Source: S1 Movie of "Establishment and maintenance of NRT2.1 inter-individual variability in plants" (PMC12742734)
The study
The authors follow expression of NRT2.1, a high-affinity nitrate transporter gene expressed in roots, in single, genetically identical Arabidopsis thaliana seedlings (Col-0 background) grown in the same environment, using live luminescence imaging and single-seedling transcriptomics.

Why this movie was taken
It is a time course of one plate of the reporter line pNRT2.1:LUC (1200 bp of NRT2.1 promoter driving luciferase; luciferin in the medium). A separate movie shows the control line p35S:LUC. Seeds are in two rows on a Petri dish of agar medium; handwritten labels on the plate and holder include "NRT 1", "Lumalum" (the automated imaging chamber) and "P1". Grey is the bright-field image; the overlaid colour appears to be luciferase luminescence, reporting NRT2.1 promoter activity (no colour scale is printed). One image every 4 h for 10 days from the end of stratification; 16 h light/8 h dark, about 25 °C. No clock or scale bar is printed. The nitrate level of this plate is not stated.

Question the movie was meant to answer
How does NRT2.1 promoter signal behave over time in each seedling, and how do seedlings on one plate compare?

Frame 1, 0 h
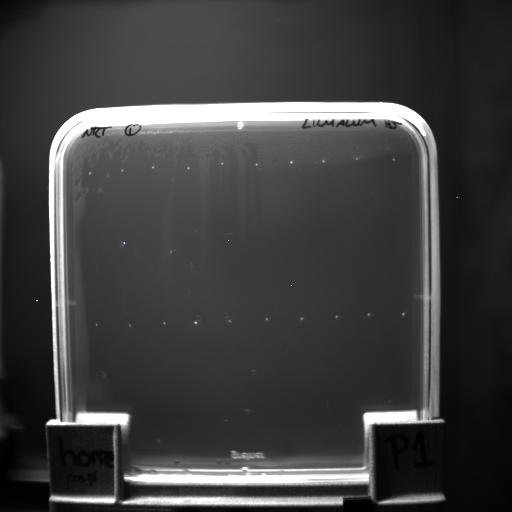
Each seed on this plate holds an embryo that will build a root and take up nitrate from the agar. In Arabidopsis roots, NRT2.1 is a plasma-membrane transporter, found mainly in the epidermis and cortex of older root regions. With its partner NAR2.1 it couples nitrate entry to protons, providing much of the high-affinity uptake when external nitrate is scarce. Other work shows that nitrate induces the gene, ample nitrogen (such as ammonium or glutamine) represses it, and light and shoot-derived sugars stimulate it, so its promoter integrates supply with whole-plant demand.

Here that promoter drives luciferase, which needs luciferin, oxygen and ATP. Active luciferase turns over within hours when luciferin is present, so light should follow recent promoter activity, though not transporter protein or uptake itself. The experiment asks how much this activity differs among genetically identical seedlings sharing one environment.

The embryos are still enclosed: about ten seeds in each of two rows appear as small pale points, with no root or shoot emerged. They have probably imbibed during stratification and are living on stored reserves. No luminescence stands out at the seeds, so the promoter is off or below detection; the sharp isolated specks, some even outside the plate, are probably detector noise.

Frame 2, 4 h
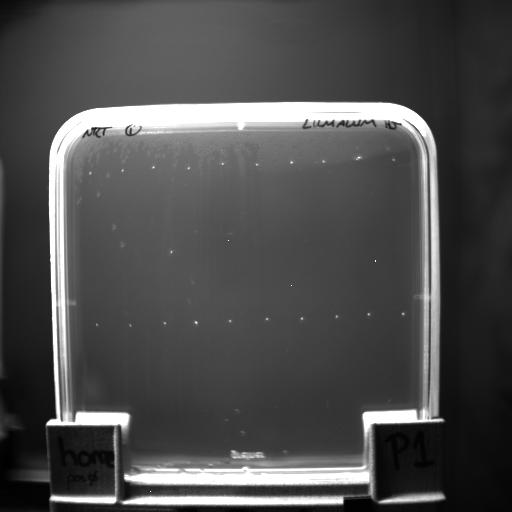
The embryos remain enclosed 4 h on: every seed keeps its place and size, no radicle has broken through, and no promoter signal stands out above background. This silence fits the stage. In Arabidopsis, stratified seeds typically need about a day or more in warmth and light before the radicle emerges. Meanwhile the embryos are probably restoring respiration, making new proteins, shifting toward gibberellin over abscisic acid, and loosening walls in the radicle and endosperm, none of which is visible here.

With no root in contact with the agar and nitrogen available from seed storage proteins, they probably have little use for NRT2.1 yet. One upper-row seed looks brighter, but the irregular glint fits reflection from water or agar better than luciferase. Some specks recur in place while others come and go away from any seed, supporting the detector-noise reading.

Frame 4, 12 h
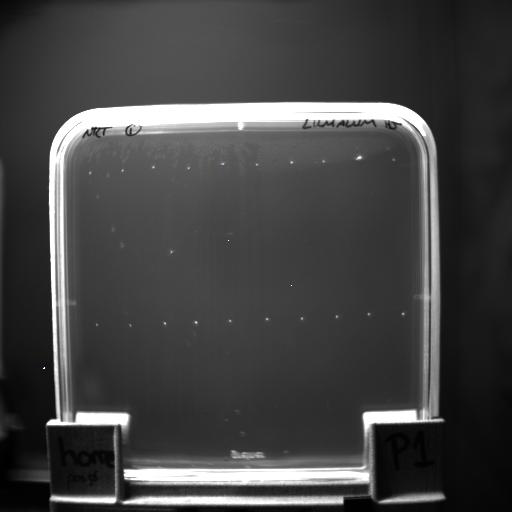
The embryos are still in the phase before germination at 12 h. Every seed keeps its position and outline, and no radicle is visible at this resolution. Inside, the radicle cells probably hold enough water but cannot yet elongate, because the seed coat and endosperm restrain them until their own walls and the endosperm cap soften. A steady outline cannot show how far that softening has gone. The plate background dims at 8 and 12 h, so this is probably the embryos' first night.

The NRT2.1 promoter still gives no sustained signal. At 8 h the sixth upper and eighth lower seeds carry a trace of luminescence in that one image, and it is gone by 12 h, too weak and fleeting to call activation. If real, it could be early transcription in the embryo, or luciferase carried over from seed development that lights up as luciferin and ATP become available. This low, shared starting point will help in judging when each seedling switches the promoter on, though signals below detection could already differ.

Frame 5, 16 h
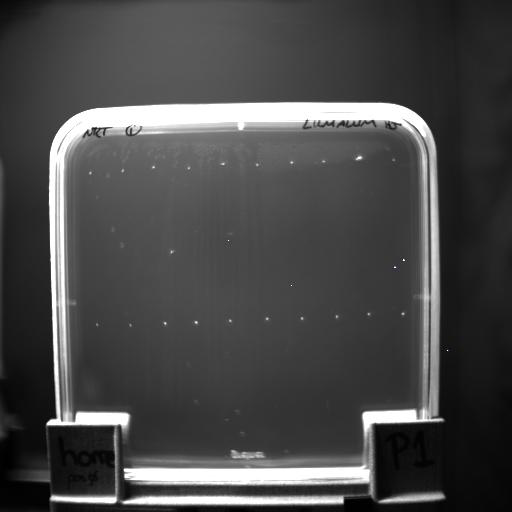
The embryos show no visible change by 16 h: every seed keeps its place and outline, and no radicle has emerged. The faint traces seen in two seeds at 8 h have not returned, so they do not mark the start of sustained NRT2.1 promoter activity. The new sharp points lie away from the seeds, one of them beyond the plate, so they cannot be seedlings switching the promoter on.

Sixteen hours of warmth and luciferin have therefore not produced detectable NRT2.1 reporter light from any of the 20 embryos. On the p35S:LUC control plate, about 12 of 20 seeds already glow at this time, so luciferin and ATP can reach luciferase inside a seed by now. The likeliest reason for the silence is little NRT2.1 transcription before a root exists, although 35S is a much stronger promoter and weak activity could still lie below detection.

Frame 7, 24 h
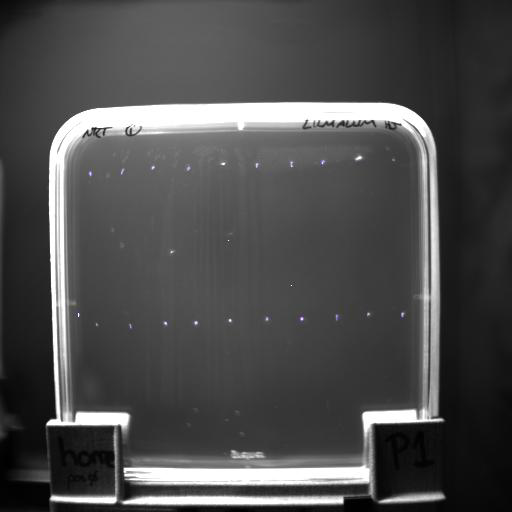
Most embryos on the plate now give detectable NRT2.1 reporter light, and several are germinating. At 20 h only a few seeds stood out, most clearly the eighth of the upper row and the seventh of the lower. By 24 h about 13 of 20 seeds glow, and some have lengthened into short downward projections, probably radicles driven out by cell elongation. The bright point beyond the left end of the lower row sits at no seed and is probably noise.

The seventh lower seed lit up while still compact, so visible elongation is not required for signal. On the p35S:LUC plate all 20 seeds already glow at 20 h, so luciferin access alone probably does not set this start; promoter induction, perhaps by nitrate reaching the embryo, is likelier, though a weaker reporter would also cross the detection limit later. Seeds at the right end of the upper row and a few in the lower remain dim, so onset differs by at least hours, perhaps reflecting germination timing more than NRT2.1 regulation.

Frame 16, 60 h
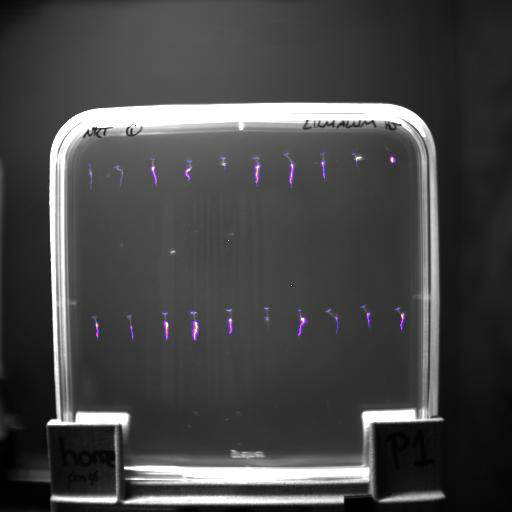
The embryos have become seedlings, and their roots drove NRT2.1 reporter light to a broad maximum at about 44-52 h before it fell by 60 h. Signal is strongest along the roots, while hypocotyls and opening cotyledons glow faintly, matching the gene's known root bias. The emerging root probably switches the promoter on as it meets nitrate and seed reserves begin to run down.

The fall could reflect feedback from nitrogen already taken up, or a daily light or sugar rhythm, since the plate background is dark at 56-60 h, probably night. Luciferin depletion or a plate-wide imaging change is less likely: p35S:LUC roots keep brightening over the same hours, and here the late tenth upper seedling, still compact, brightens as its neighbours dim.

Siblings now diverge: the upper sixth and seventh and lower third and fourth stay bright, while the upper first and second and lower sixth have nearly faded despite having germinated. Germination timing therefore cannot explain all the variation, though root size still contributes.

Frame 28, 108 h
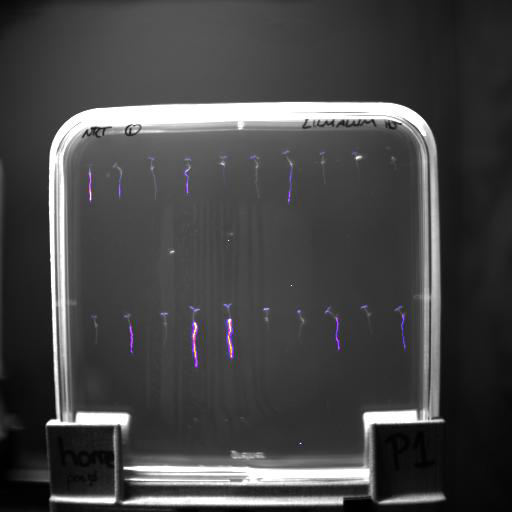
The surviving roots run a daily rise and fall in NRT2.1 promoter activity, but siblings differ greatly in its size. Reporter light dipped near 68-72 h, recovered by 76-80 h, dipped again at 84 h, then climbed to a maximum near 100-104 h before falling in several roots at 108 h. The plate background is dark at 80-84 and 104-108 h, probably night, so roots peak around lights-off and decline in the dark. In other seedlings NRT2.1 transcript also kept rising through the day (PMC8045763). Recovery rules out irreversible luciferin depletion in these roots, and p35S:LUC roots do not fall on these nights.

The ranking has also changed. The upper first and lower second have strengthened since 60 h, while the upper sixth and lower third have almost gone dark; the lower fourth and fifth now dominate. Most strong roots have lengthened, whereas the dark lower first, third and seventh barely have, so stalled growth or poor root health may contribute. The upper third and sixth also lengthened, however, so growth alone does not predict signal. Cotyledons glow even above dark roots by day and dim on both nights, so some of that glow may be chlorophyll's delayed fluorescence rather than promoter activity. The tenth upper seedling's brightness at 60 h was transient, and it has not formed a substantial root.

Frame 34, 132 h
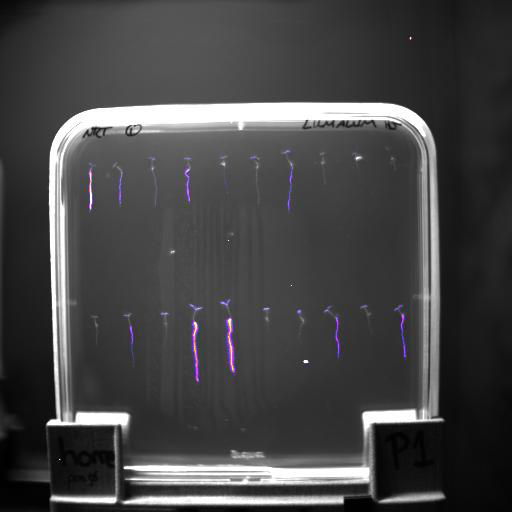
The growing roots keep a daily pattern of NRT2.1 promoter activity, while each seedling keeps or shifts its own level. Low around 108-112 h, most luminous roots brightened through the day to a maximum near 124-128 h. By 132 h, late in the dark period, the upper second and seventh and lower second, eighth and tenth were falling, while the upper first and lower fourth and fifth barely dimmed. Peaks have now recurred near 76-80, 104 and 128 h, each around lights-off. The upper seventh alone dropped sharply at 116 h. Cotyledons were bright from 112 to 124 h and dimmed at 128-132 h, even above dark roots, so shoots follow the lights more directly than roots do. Light, sugars or the clock could drive the roots; a plate-wide change in ATP, luciferin or imaging is unlikely, because p35S:LUC roots show almost no such cycle.

Compared at the same phase, the lower fourth and fifth still dominate and their roots lengthen, while the lower second weakens despite elongating, so growth and promoter output separate. The upper fifth's root gained faint signal but has nearly lost it again. The lower first, third and seventh scarcely grow and their roots stay dark.

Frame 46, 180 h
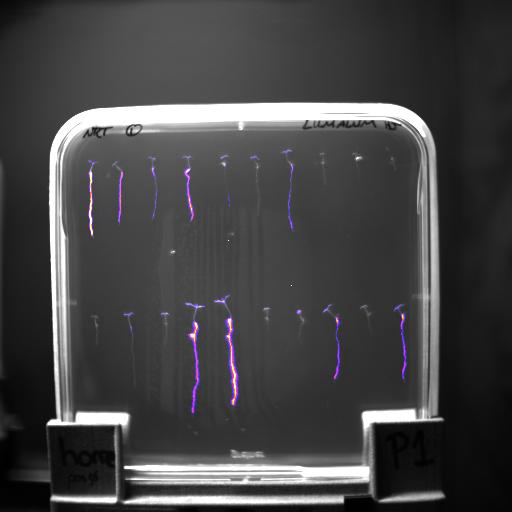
The growing roots keep their daily rise and fall, but individual NRT2.1 promoter levels have drifted further apart. At the same phase as 132 h, the upper second and fourth are stronger, and the upper third, dark then, now glows along much of its root. The lower second has elongated yet lost nearly all its root signal. Siblings therefore change direction independently, perhaps through differences in internal nitrogen status or sugar supply, though local nitrate and luciferin could also contribute.

The strongest roots still lengthen. The lower fourth now bears a bright side projection near its base, and the fifth a smaller bright spot, visible from about 172-176 h, probably emerging lateral or adventitious roots. The p35S:LUC plate shows similar bright side organs, so dense young tissue alone may add light.

Root light was lowest near 160-168 h and highest near 176 h. Cotyledon glow instead rose fully by 160 h, held through the light period to 172 h, and fell at 176-180 h in the dark, even above stalled roots. Shoot and root therefore differ in timing, which argues against a purely plate-wide imaging rhythm; the near-steady p35S:LUC plate argues the same. NRT2.1 transcript was near-negligible in shoots elsewhere (PMC8045763), so chlorophyll's delayed fluorescence could contribute.

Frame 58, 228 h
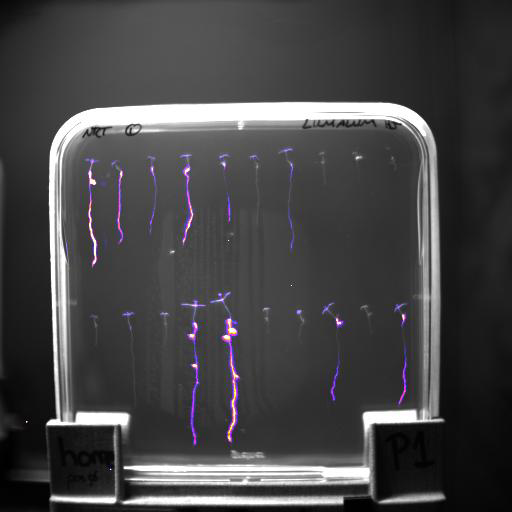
The strongest seedlings carry intense NRT2.1 reporter light in side organs while their primary roots keep growing. The lower fourth and fifth carry bright projections near the root base and farther down, and the upper first and lower eighth have gained basal bright spots. Their spread supports lateral roots, with adventitious roots possible at the base. These spots stay bright around 212-216 h as several primary roots dim.

Light also shifts along the primary root. In the lower eighth and tenth, middle regions fade while distal regions stay luminous, unlike the older-root bias known from other work. On the p35S:LUC plate, however, side organs and root tips are also the brightest parts, so dense young tissue, ATP or luciferin access probably explains part of this pattern, and local nitrate depletion need not be invoked.

Cotyledons are bright through the light period to 220 h and dim at 224-228 h, just as the roots peak, again separating shoot and root timing. At matching phase, the upper third and fifth have strengthened and the upper seventh has weakened. The lower second still elongates almost without root signal, so growth and reporter output remain separable.

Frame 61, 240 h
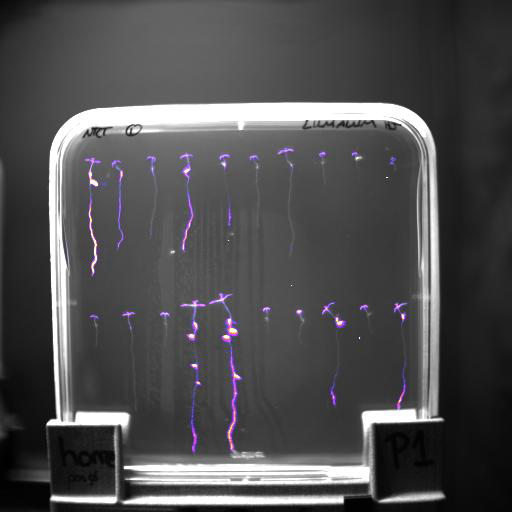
Shoots switch into their bright phase together while the roots keep following individual courses. Between 228 and 232 h cotyledons brighten on nearly every seedling, even above stalled roots and on the tiny upper tenth, then stay bright to 240 h, so these shoots are probably alive. The step coincides with the plate background brightening at lights-on and repeats those of earlier mornings. It could report light-driven luciferase, but chlorophyll's delayed fluorescence after illumination could also produce it; p35S:LUC cotyledons change far less, and a non-transgenic control would decide.

The upper third and seventh roots sink to very low light by 240 h, but both fell this far at about 188-192 and 212-216 h and then recovered, so this is probably their daily trough rather than a lasting loss. The upper first stays strong. In the lower eighth and tenth, root light dips at 232 h, then recovers mainly toward the tip. The lower fourth's probable laterals stay bright, and a spot farther down intensifies. Strong primary roots still lengthen, so siblings sharing one plate finish with very different promoter output, probably combining regulatory differences with root growth and condition.

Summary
Arabidopsis roots use NRT2.1 to take up scarce nitrate, and other work shows its promoter integrates nitrate, nitrogen status, light and sugars. Here the embryos showed no sustained reporter light through 16 h, when many p35S:LUC control seeds already glowed. About 13 of 20 seeds glowed by 24 h as germination began, and root light peaked broadly near 44-52 h.

After that, most growing roots followed a daily rhythm with independently drifting levels. Light rose through the day, peaked around lights-off (near 76-80, 104, 128, 152, 176, 200 and 224-228 h) and was lowest from late night into the first half of the next day. Control roots were nearly steady, so the rhythm is probably promoter-driven; light, sugar or clock control remains unresolved. The lower fifth root elongates steadily from about 120 to 240 h while its light pulses only mildly.

Side organs, probably laterals, appeared on that root from about 176 h near the base and 212-216 h farther down. About ten of 20 seedlings had clear root light at the 224-228 h peak and eight at 240 h; two mostly dark roots, the upper sixth and lower second, had still elongated. Nitrogen feedback or root health could explain the loss, but neither was measured.

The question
The movie answers this largely. Reporter signal behaves differently in each seedling: it appears with germination, pulses daily, and then persists, rises, fades or returns. Rank is not fixed: the upper first is weak at 60 h but strong later, and the lower third does the reverse. The lower second elongates while dark, so size alone cannot explain the differences. From 80 h, root light among 12 growing seedlings had a coefficient of variation of about 0.8-0.9, against about 0.3 among 15 growing p35S:LUC seedlings, and stalled control roots kept glowing while stalled roots here went dark. Much of the variation is therefore probably specific to the NRT2.1 promoter. This rests on one plate of each line, display-scaled signals and an unknown nitrate level.

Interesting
1. Probable lateral roots on the lower fifth stay bright while its primary root pulses (from about 190 h). Young laterals may escape the daily control; elsewhere the clock is rephased during lateral root development (PMC4506504). Dense tissue or saturated display could flatten their rhythm, and control laterals are bright too. Moderately sure. Test with unsaturated imaging and a nuclear NRT2.1 reporter beside a constitutive one.

2. Root light in the lower eighth and tenth shifts toward the tip by 240 h, and the upper fifth glows only distally. p35S:LUC roots are also brightest at the tip, so tissue density, ATP or luciferin may explain much of it; repression of older regions by acquired nitrogen remains possible. Sure of the shift, unsure of the cause. Test by resupplying nitrate or luciferin locally in both lines.

3. Cotyledons brighten together every morning, as between 228 and 232 h, and dim at night, even above dark roots, while control cotyledons barely change. Shoot NRT2.1 transcript was near-negligible elsewhere (PMC8045763), favouring chlorophyll delayed fluorescence. That light normally fades within about a minute of darkness (PMC4435651), yet the glow falls in two steps across the night, hinting at some luciferase. Unproven. Test with non-transgenic seedlings, no luciferin, and a longer dark delay before imaging.

